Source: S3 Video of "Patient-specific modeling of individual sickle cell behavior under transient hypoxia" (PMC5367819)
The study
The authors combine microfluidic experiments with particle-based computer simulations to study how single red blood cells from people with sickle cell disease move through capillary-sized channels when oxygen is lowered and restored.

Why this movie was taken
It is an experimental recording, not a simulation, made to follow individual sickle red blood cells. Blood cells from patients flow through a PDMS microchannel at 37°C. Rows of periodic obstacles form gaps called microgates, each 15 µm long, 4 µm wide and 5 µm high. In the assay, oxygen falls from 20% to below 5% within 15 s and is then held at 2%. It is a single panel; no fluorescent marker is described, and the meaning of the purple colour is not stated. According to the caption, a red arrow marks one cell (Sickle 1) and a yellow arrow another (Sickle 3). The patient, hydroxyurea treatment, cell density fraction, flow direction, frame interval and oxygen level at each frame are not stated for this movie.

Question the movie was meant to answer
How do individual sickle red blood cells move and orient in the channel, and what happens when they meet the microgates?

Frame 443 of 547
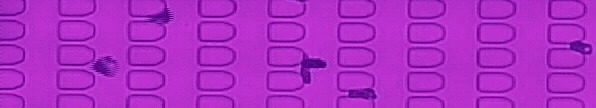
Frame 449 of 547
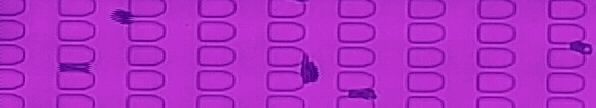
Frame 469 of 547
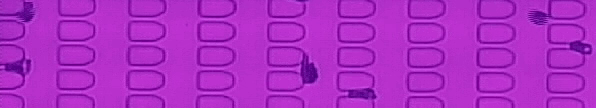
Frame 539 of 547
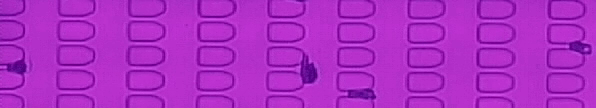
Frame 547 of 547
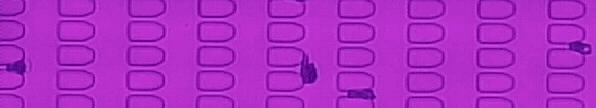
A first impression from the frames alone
The stalled cell's haemoglobin-rich rear rim draws in and fades to a faint membrane-like arc. Seen: at 469–484 the cell has a dark flared rim across the gate mouth, separated by a pale band from a dark body. By about 515 only a faint arc remains and the body is fuller. None of the other lodged cells visibly remodels like this. Inference: haemoglobin may leave a thin membrane fold and collect in the body, as a folded parachute skirt relaxes or as a polymer domain retracts and leaves nearly empty membrane. Rolling, defocus or haemoglobin loss would look similar. If real, a captured cell separates into dense core and pale membrane while held.

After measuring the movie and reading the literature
Stuck sickle cell backs out of its gate
In one sickle cell jammed halfway into a narrow gate, the dark rear edge fades to a faint arc over about one to two seconds while the body darkens and the whole cell draws back slightly against the flow; the cause was not tested.

Untested first: no movie here records polymer, membrane, cell height, local pressure or oxygen, so the cause of what follows is open.

The cell is not one of the stiff, elongated cells the authors highlight. It passes seven of seven earlier gates in this field, about ten frames each, folding its rear into a skirt at every entry. Late in flight it already shows a dark front and paler rear. At about frame 463 it stops halfway into the last visible gate.

The first reader's description holds. The dark bar behind the mouth fades, mostly between frames 485 and 510, to a faint arc. With a local baseline, the rim falls from 14.9 to 8.7 by frames 513-522 and the core rises from 42.9 to 47.0; blue gives 8.4 to 4.1 and 21.9 to 25.5. An empty gate measured the same way stays near zero. Focus and drift are excluded. The reader missed that the tip and core also draw one to three pixels upstream, depending on the metric, then partly return. The whole cell loses 12-15% of its absorbance after frame 520, more than other lodged cells.

How general is it? Rim fading is a single cell. Withdrawal with rounding occurs in two of six arrests: this cell and one in S7, which has no separate rim and whose summed absorbance rises as it rounds, a warning about calibration. Sickle 1, the right-hand cell and both S4 arrests stay put.

Matching arrests to Fig 3c gives about 30 frames per second, placing the fading near 41 s, when the published oxygen trace starts to rise. Other lodged cells lose absorbance faster only after about 515, and one slips downstream after 538. Fading may therefore precede effective reoxygenation, but wall controls are mixed and oxygen was not logged for this movie.

I narrowly prefer stiffening of the trapped cell with contents gathering into a core (about 42%) over passive recovery of the entry fold (about 33%). That all seven earlier entries made a fold counts for the passive reading. Tilt out of plane remains possible. The reader's idea that capture itself separates core from membrane is not supported, because the split predates capture; redistribution while held is compatible, not proven.

Figures 1 to 6 of the source paper and the text read do not report it. The nearest opened work describes sickling texture in free cells and slit retention. A membrane dye, a z-stack and logged oxygen would decide, alongside normal cells halted by stopping flow.

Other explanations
1) Passive viscoelastic recovery of an entry fold and of over-invasion, about 33%. For: 7 of 7 earlier entries fold the rear; smooth time course; needs no polymer. Against: it must draw back against flow, but pressure across this gate is unknown. 2) Early reoxygenation relaxing the fold, about 10%. For: overlap with the plotted oxygen rise. Against: other lodged cells change later, and softening would be expected to push the cell in, as at 530-547. 3) Skirt tilting or rolling out of plane, about 10%. For: no z-stack; 5-um-high channel. Against: does not by itself predict core gain and withdrawal. 4) Defocus, drift or exposure, <2%: excluded by wall edges, empty-gate boxes and other lodged cells. 5) Haemoglobin loss, <3% for the fading: whole-cell OD held to ~520; the later 12-15% fall is larger than in the other lodged cells, so some loss or OD compression late on is not excluded.

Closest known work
Nearest opened: PMC11008125 (passages): single sickle cells in a microfluidic device turn misshapen with dark coarse texture on deoxygenation and reverse on reoxygenation. Same: shape and darkness change in one cell. Differs: no gate-held cell, no rim fading in the passages read. PMC9963977 (passages): sickle cells retained at 3-um slits in hypoxia, slits reopen on reoxygenation. Same: capture and release in a similar device. Differs: no withdrawal or internal redistribution in passages read. PMC13303521 (passages): slow shape recovery of red cells after immobilisation in a constriction. Same: supports passive recovery. Differs: recovery outside the constriction. PMC5028878: not opened, search opening only, spatial haemoglobin heterogeneity in sickle cells. The parent assay paper (ref 23) was not found by search, and an id tried from memory was not in the open collection, so it remains unchecked. Left as new: only the description of rim fading with core gain and slight withdrawal in a held cell, n = 1.

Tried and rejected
Defocus, drift, duplicates. Capture as the cause of the core/pale split: rejected, it is seen in flight. First OD pass used a background containing static cells and a drifting blue level; replaced by local baselines. Two cell masks in a check (Sickle 1 and right cell) were misplaced and not used. Generality of withdrawal: rejected. Six arrests: target yes, S7 yes; Sickle 1 no (centroid 229.9-230.2 px), S4 first and second gates no, and right cell no (centroid steady; tip metric noisy, images unchanged). Calling the two withdrawing cells soft and the others rigid was done after seeing the result. Wall controls for the late OD fall are mixed: wall A also falls ~5%, mostly between 495 and 510, wall B does not; lodged cells had already drifted down about 7% from 360 to 495. So the reoxygenation reading of the late fall is suggestive only.

